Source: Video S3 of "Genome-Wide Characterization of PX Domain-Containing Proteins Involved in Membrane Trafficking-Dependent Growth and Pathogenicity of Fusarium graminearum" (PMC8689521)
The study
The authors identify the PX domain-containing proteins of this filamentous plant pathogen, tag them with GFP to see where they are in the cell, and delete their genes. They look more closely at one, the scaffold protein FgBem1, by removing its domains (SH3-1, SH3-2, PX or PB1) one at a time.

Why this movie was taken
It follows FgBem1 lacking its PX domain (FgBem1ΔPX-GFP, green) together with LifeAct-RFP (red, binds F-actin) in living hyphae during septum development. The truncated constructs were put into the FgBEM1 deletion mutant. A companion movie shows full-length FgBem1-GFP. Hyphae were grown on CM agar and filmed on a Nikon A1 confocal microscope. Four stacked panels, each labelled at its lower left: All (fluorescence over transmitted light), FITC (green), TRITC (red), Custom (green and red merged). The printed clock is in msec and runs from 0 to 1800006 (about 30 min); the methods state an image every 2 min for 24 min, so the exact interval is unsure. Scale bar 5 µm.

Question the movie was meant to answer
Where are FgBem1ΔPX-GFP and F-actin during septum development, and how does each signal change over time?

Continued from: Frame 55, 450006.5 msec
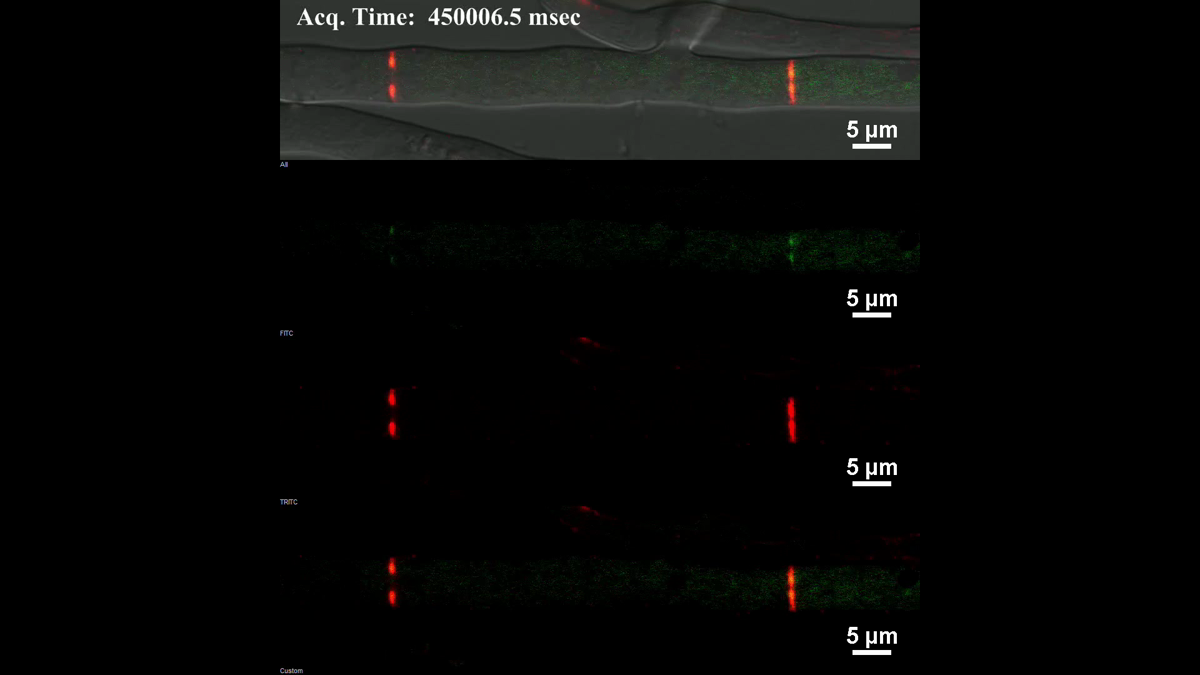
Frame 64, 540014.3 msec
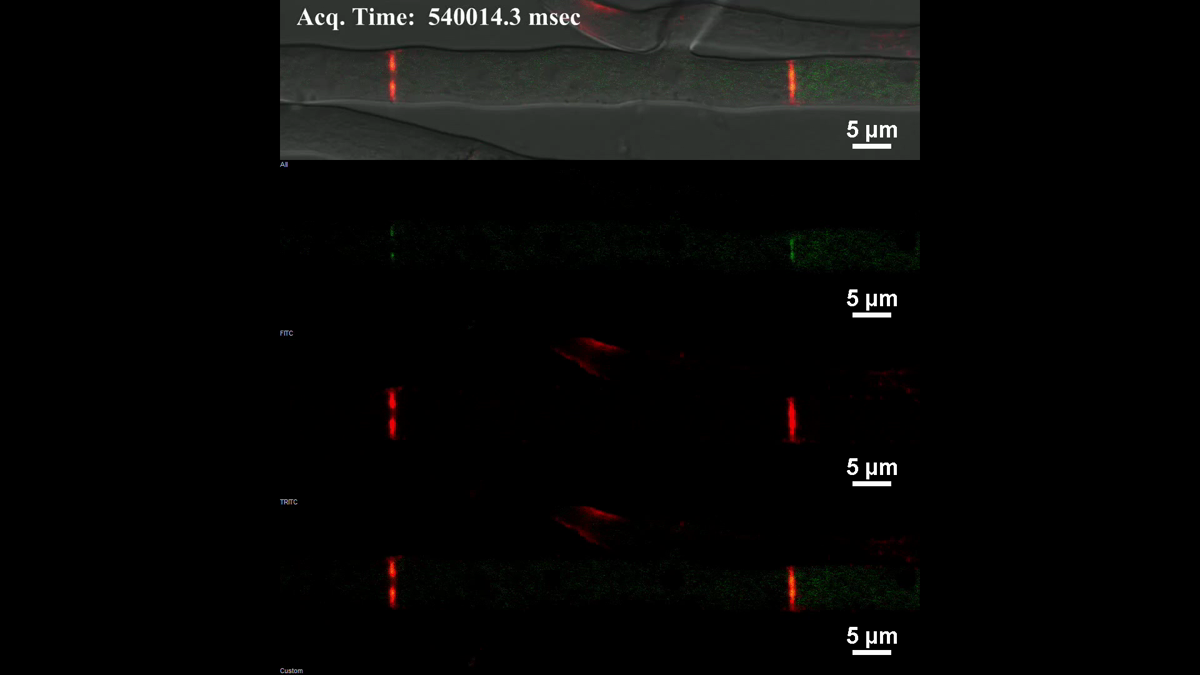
The right septum appears to have closed at this resolution. Its two F-actin bars have merged into one, brightest in the middle, though a narrow pore could remain. The left ring keeps constricting, its LifeAct spots moving from about 3.9 to 3.1 µm apart as actin extends back to the cortex.

FgBem1ΔPX-GFP at the right septum is now a short line over roughly the central half of the actin bar, consistent with edge points coming together. LifeAct is also brightest there, and the left GFP points match its actin spots, so bleed-through remains possible.

Cytoplasmic FgBem1ΔPX now drops abruptly at the right septum. Such a sharp step fits restricted exchange between compartments better than the focus drift suggested earlier, although why the middle compartment dims faster is unclear.

In the neighbouring hypha, F-actin has brightened along both sides of about 10 µm of cortex. This is probably a septal actin tangle, which in *Neurospora* condenses into a ring.

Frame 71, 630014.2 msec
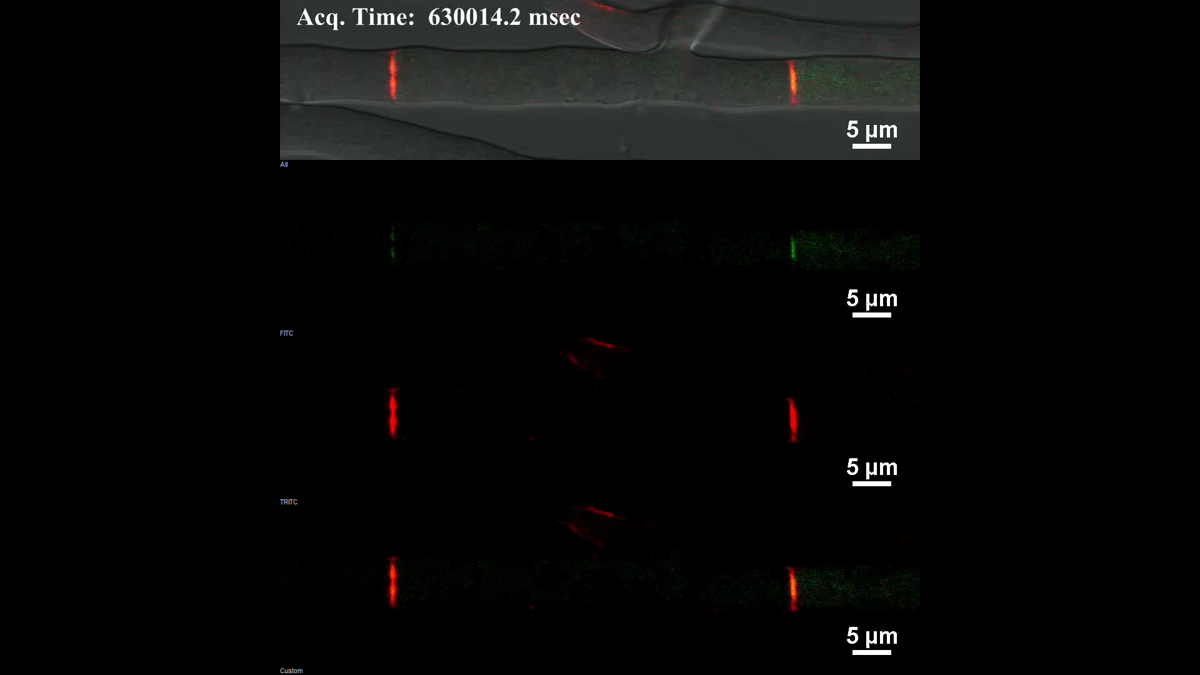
The left ring is now entering the late closing stage that the right septum passed through about two intervals ago. Its LifeAct spots have moved from about 3.1 to 2.3 µm apart, and their tails have lengthened so that F-actin nearly spans the hypha, with only a narrow central notch. The right septum stays closed at this resolution, but its actin bar is now slightly bent. A pressure difference between compartments could bow a young cross-wall, though a small shift in its plane would look similar.

FgBem1ΔPX-GFP forms a sharper line over the middle of the right septum, while cytoplasmic GFP fades on both sides. At the left ring its points are dimmer, although LifeAct there is comparably bright. This mismatch weakens the bleed-through explanation, with LifeAct saturation the main caveat. Without its PX domain, the scaffold therefore probably persists at the septum after closure.

In the neighbouring hypha, the cortical F-actin has thinned and dimmed without forming a ring, so the suggested septal tangle remains unconfirmed.

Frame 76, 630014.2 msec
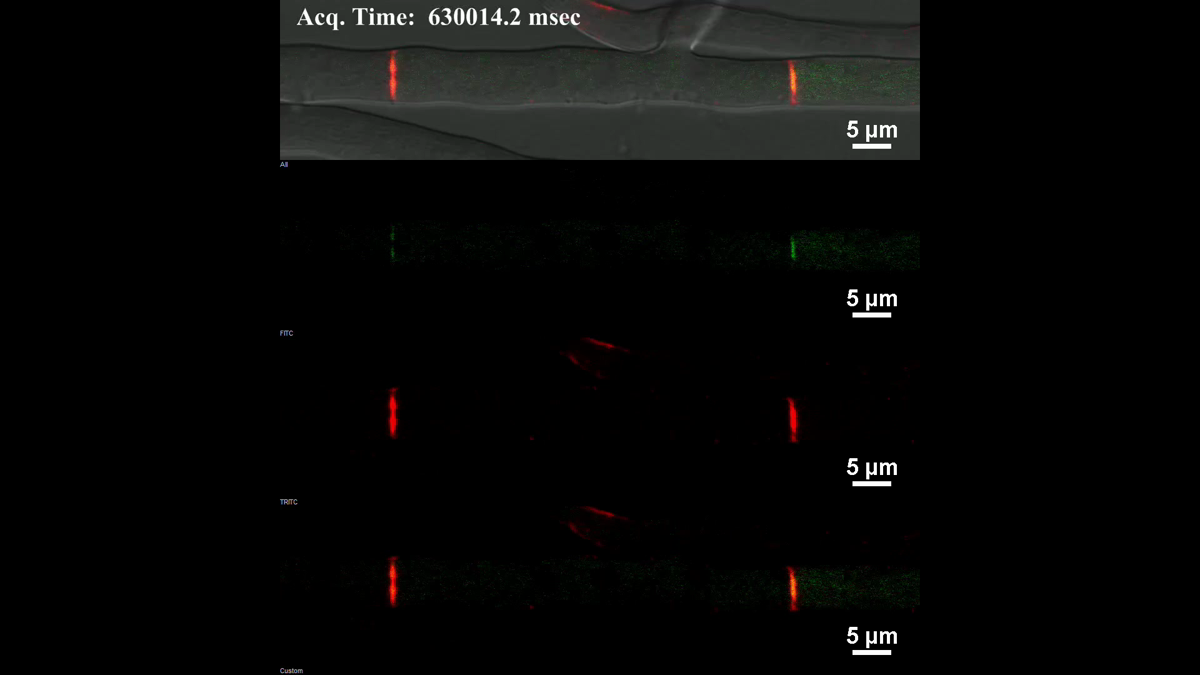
The hypha has not visibly changed, and the clock still reads 630014.2 msec. This is the same acquired time point, so it gives no evidence that the left ring has paused or that FgBem1ΔPX at the right septum is stable.

The left ring is now advanced enough to test the earlier offset argument, and it supports it only weakly. Its F-actin reaches back to the cortex, while the FgBem1ΔPX-GFP points stay about 2.4 µm apart, at the inner part of the ingrowth. That is where a scaffold riding the closing edge should be, but the points also sit on the brightest LifeAct, and the dimmer actin tails might bleed through too little to detect. The stronger evidence for recruitment without the PX domain is therefore the brighter GFP at the closed right septum than at the left ring. Later time points can show whether that line outlasts the actin there.

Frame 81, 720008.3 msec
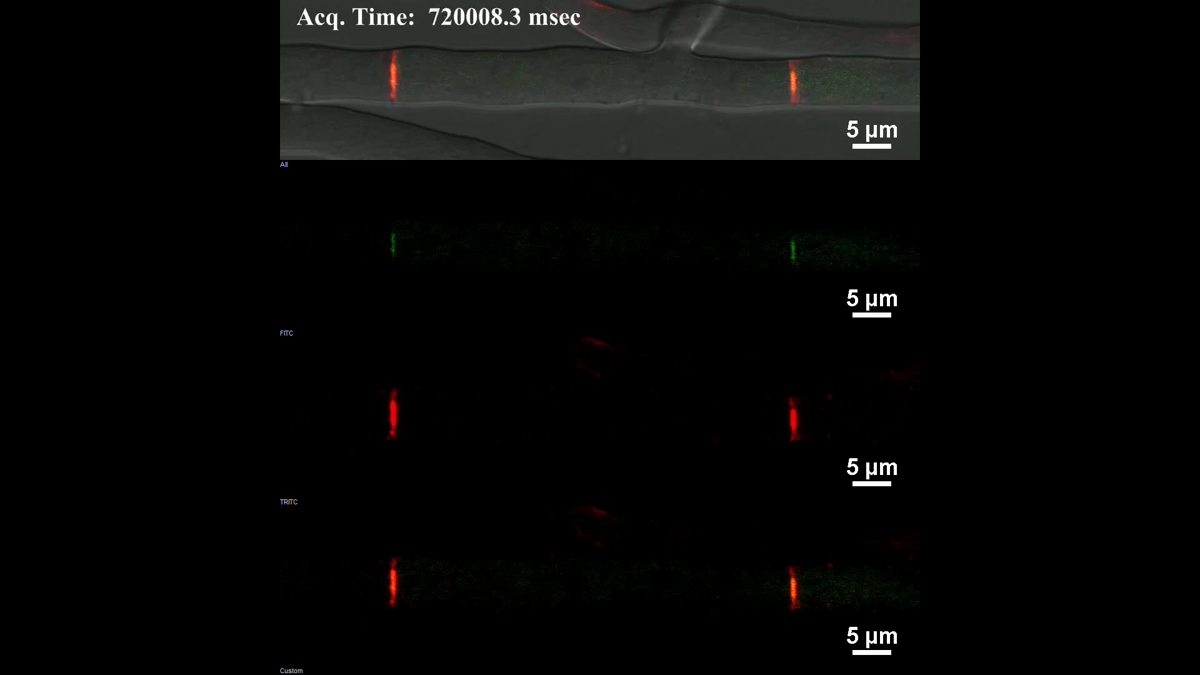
The left septum has now closed at this resolution, about 180 s after the right one. Its two LifeAct spots have merged into one bar, brightest in the middle, although a narrow pore could remain. FgBem1ΔPX-GFP changes with it: the separate points become a brighter, nearly continuous line about 3.4 µm long. The right septum made the same transition on closing, so the truncated scaffold probably collects there late in closure without its PX domain. LifeAct is concentrated in the same place, however, and the two septa now have similar GFP, so the earlier brightness mismatch no longer argues strongly against bleed-through.

At the right septum, actin near the cortex has thinned, leaving a bright core about 3 µm long, which suggests disassembly from the outer, older part. The bar is straight again, so any bowing was transient.

Cytoplasmic FgBem1ΔPX now steps down sharply at the left septum, while the step at the right has shrunk as the compartment beyond dimmed. Restricted exchange remains plausible, but residual pore flow, bleaching or focus could affect these levels.

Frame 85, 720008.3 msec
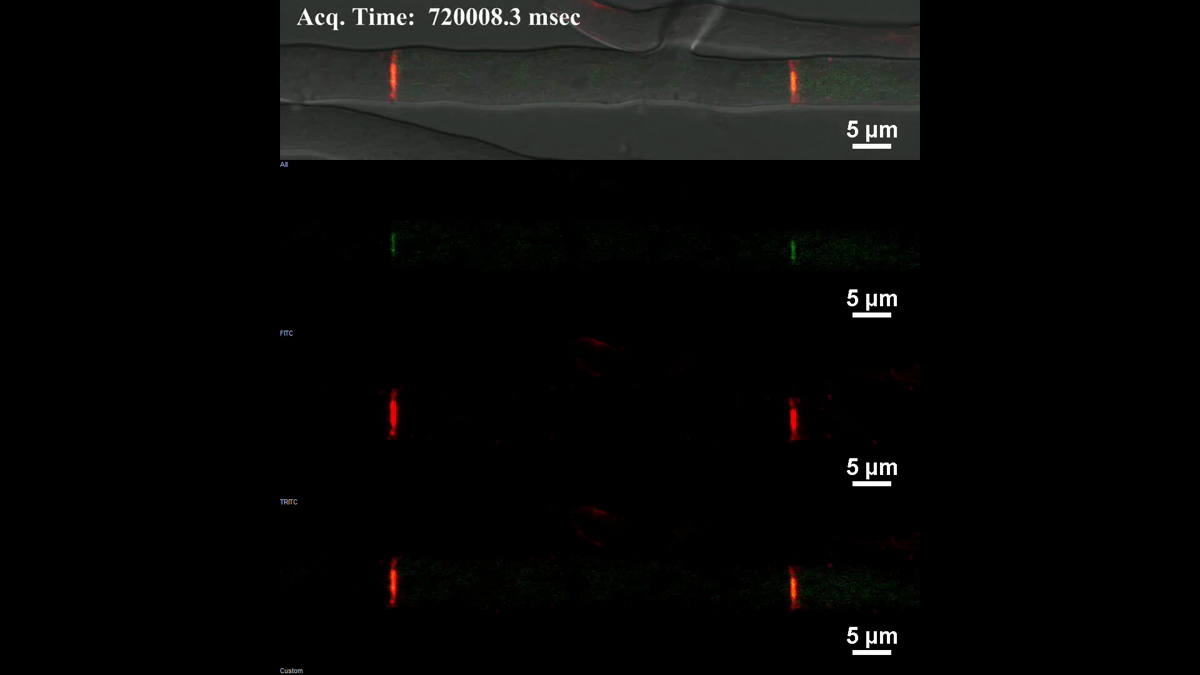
The hypha has not visibly changed, and the clock still reads 720008.3 msec. This is the same acquired time point, so it cannot show whether the left septum has finished closing or how fast F-actin is leaving the right one.

The two closed septa do sharpen the remaining question. At each, FgBem1ΔPX-GFP covers about the same length as the bright LifeAct core (roughly 3 to 4 µm) and is not detectable along the dimmer actin near the cortex. The truncated scaffold could be retained on the newest, central part of the septum, perhaps around a pore too small to resolve, or strong LifeAct there could be bleeding through. Matching position can no longer separate these explanations. If F-actin now disassembles, bleed-through should fade with it, whereas scaffold held by membrane or polarity partners could remain. The right septum, already losing its outer actin, should give that answer first.

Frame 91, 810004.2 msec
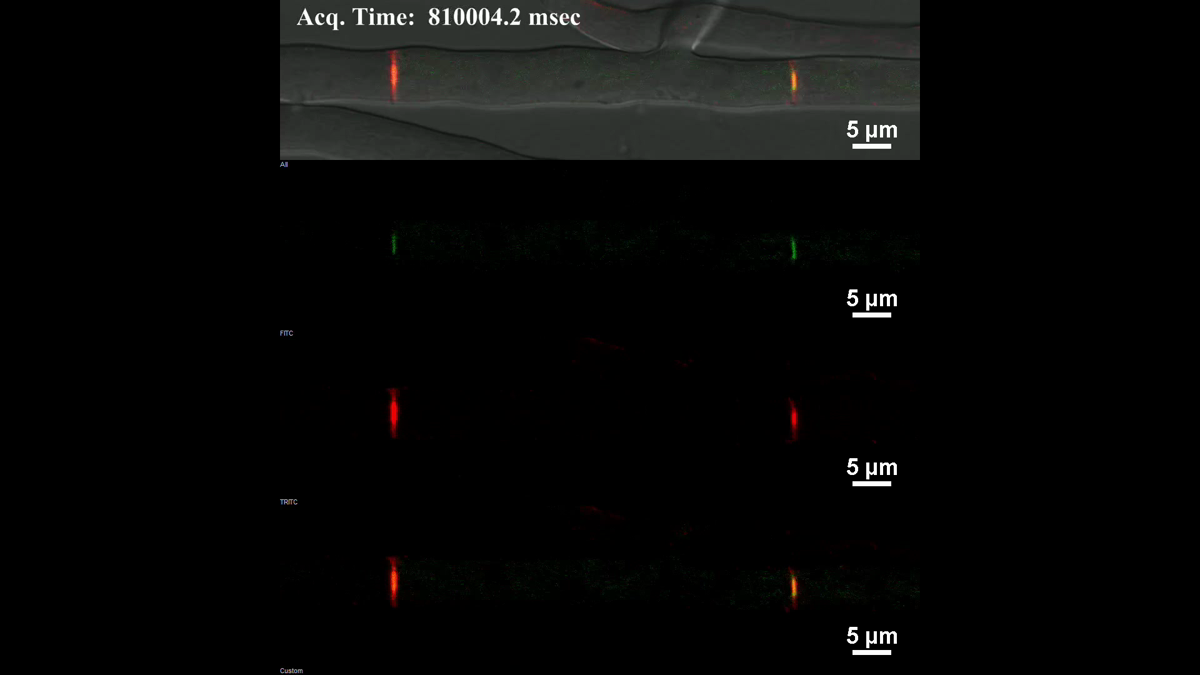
F-actin is now leaving the right septum while FgBem1ΔPX-GFP stays, the result that best separates true recruitment from bleed-through. Over 90 s, the LifeAct core there has narrowed and dimmed and its cortical ends have faded further, yet the GFP line, about 3 µm long, is as bright as before or slightly brighter. Bleed-through should have fallen with the actin. At the left septum, LifeAct is stronger but GFP is no brighter, which points the same way. The truncated scaffold therefore very probably occupies the central septum without its PX domain and outlasts much of the contractile actin, perhaps held by partners at the membrane or around an unresolved pore.

The left septum, closed more recently, keeps its bright actin core, while its GFP line has shortened slightly, from about 3.4 to 2.8 µm.

Cytoplasmic FgBem1ΔPX has dropped sharply beyond the right septum, nearly erasing the step there. Residual pore flow, bleaching or focus could explain this, so that step is weak evidence for a sealed compartment.

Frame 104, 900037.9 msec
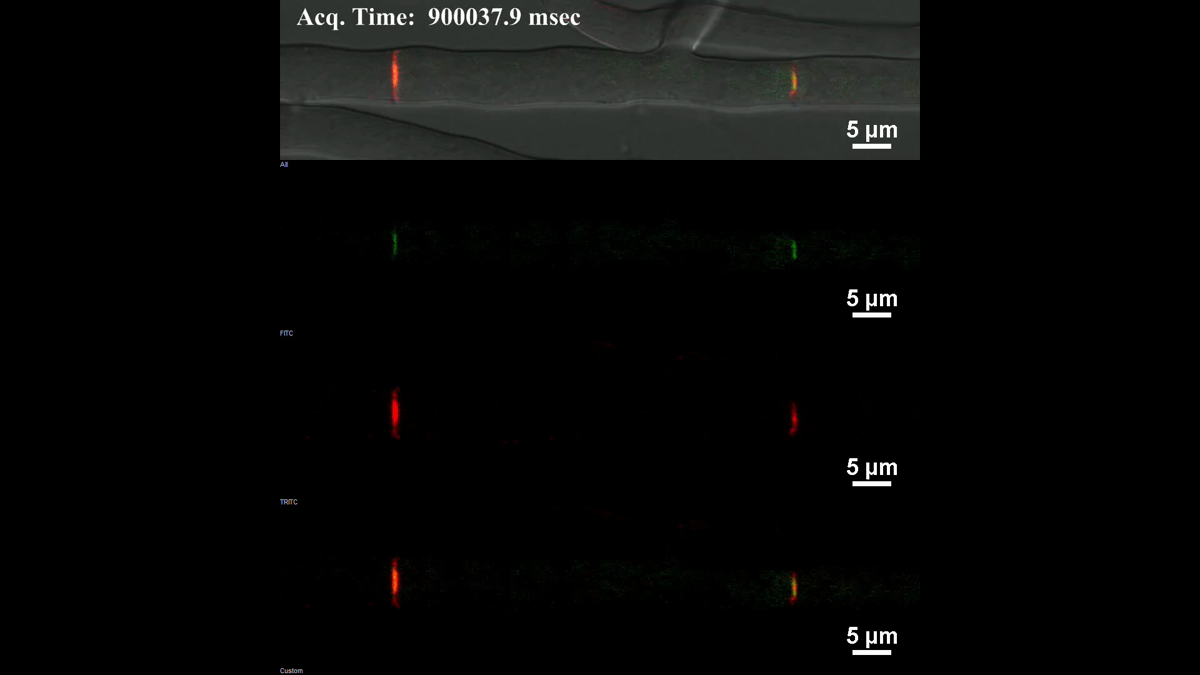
F-actin is still being lost from the right septum: the LifeAct core is dimmer and thinner, leaving a faint bar and a small spot near one cortical end, possibly residual ring actin or an endocytic patch. FgBem1ΔPX-GFP is now fading there too, losing about a third of its signal, much the same fraction as LifeAct, as its line shortens from about 3.1 to 2.5 µm. It remains prominent relative to the weakened actin, so the earlier evidence for retention without the PX domain survives, but this parallel loss adds nothing to it.

The left septum, about two intervals younger, keeps a strong actin core although its cortical ends are thinning. Its GFP line is at least as bright as before and now extends to nearly 4 µm, so the shortening noted before was not lasting. Because the left line did not fade, bleaching across the whole hypha cannot be the main cause of the drop at the right; local loss or a local focus change fits better.

Cytoplasmic FgBem1ΔPX is now low on both sides of the left septum, almost erasing the step there. At the right septum the step has reversed, with cytoplasm on the middle-compartment side now brighter than that beyond. Neither septum therefore gives reliable evidence of a complete seal.

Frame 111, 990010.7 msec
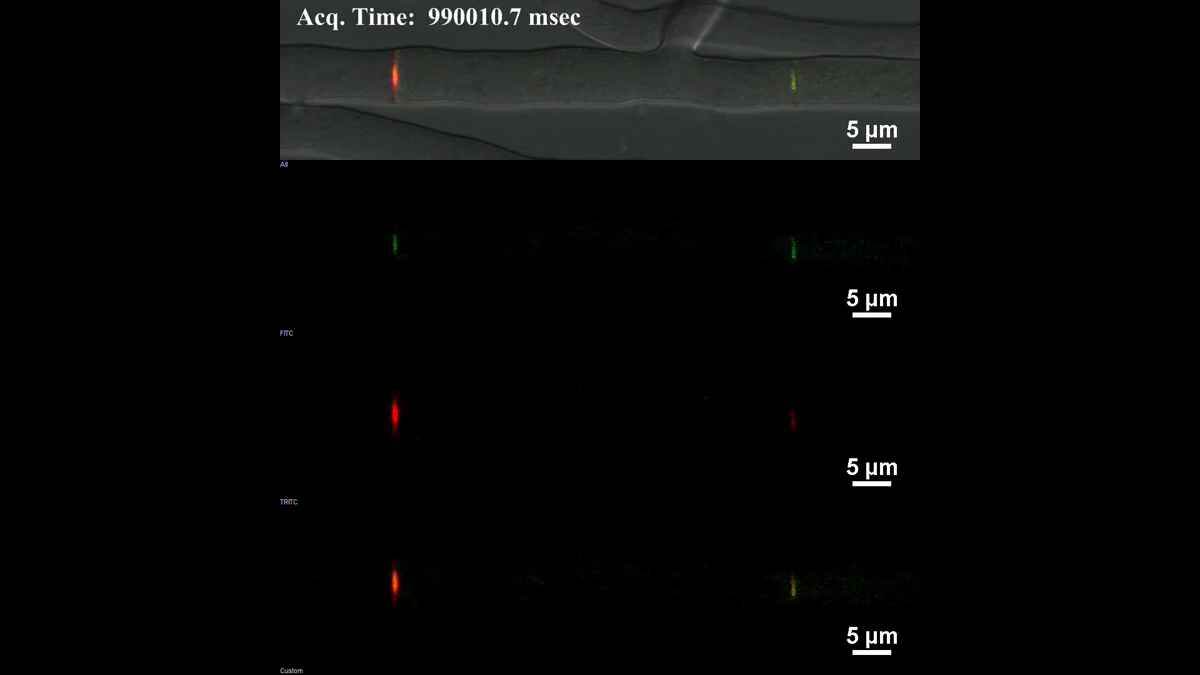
The right septum is losing most of its F-actin while FgBem1ΔPX-GFP remains, giving the clearest separation of the two so far. Its LifeAct bar has become faint and patchy, and the small spot near one cortical end has gone, yet the GFP line has lengthened from about 2.5 to 3.1 µm and is about as bright as before. Strong actin at the left septum rules out general LifeAct bleaching, so local disassembly is likely. Bleed-through can hardly explain a GFP signal that matches or exceeds the actin; the truncated scaffold is probably held by membrane or polarity partners. The fading reported at 900 s was therefore not a steady loss.

The left septum keeps its bright actin core while its cortical ends thin, following the right's earlier course. Its GFP line has shortened from about 4 to 2.7 µm, but such lengths have fluctuated.

Cytoplasmic FgBem1ΔPX again steps at the right septum, brighter beyond it, which revives restricted exchange without proving a seal.

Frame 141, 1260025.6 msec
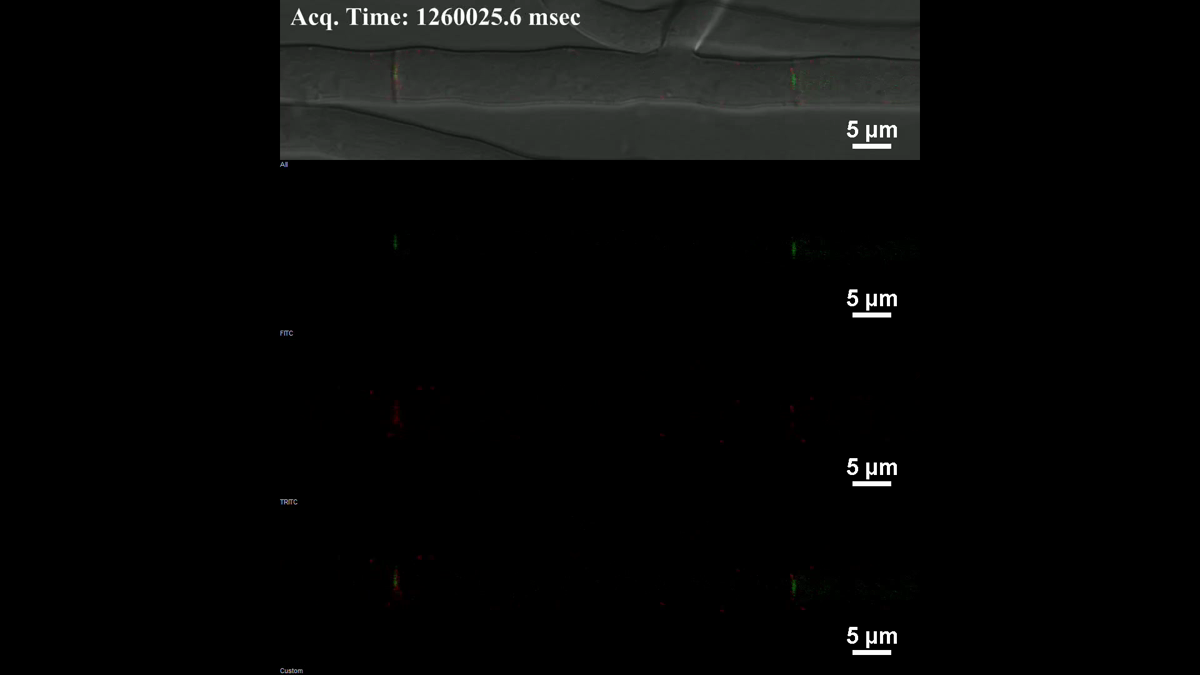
The left septum has now lost most of its F-actin too, repeating the right septum's course at the same pace. Its LifeAct falls to about a sixth of its peak by 1170 s, some 7.5 min after closure; the right had dropped to about a tenth at the same age. Disassembly therefore probably follows each ring's own closure. By now the left has only a faint, patchy bar and the right a few actin spots. Small LifeAct patches dot the cortex, several beside the septa, which argues against bleaching as the sole cause; they may be endocytic patches, which flank developing septa in *Neurospora* (PMC4011870).

FgBem1ΔPX-GFP remains centrally at both septa, though both lines have dimmed by about half or more and shortened to about 2 µm. With actin so weak, bleed-through cannot explain it: retention without the PX domain is now seen twice. In *Neurospora*, the septal protein BUD-4 likewise stays on the inner half of the septum after formin, myosin and tropomyosin have gone (PMC4011870). A thin cross-wall is visible at the left, where bright actin could have masked it earlier.

Cytoplasmic FgBem1ΔPX is nearly gone between the septa but persists beyond the right one. This step, present again since 990 s, is compatible with restricted exchange, but it reversed at 900 s and bleaching probably contributes, so it does not show a seal.

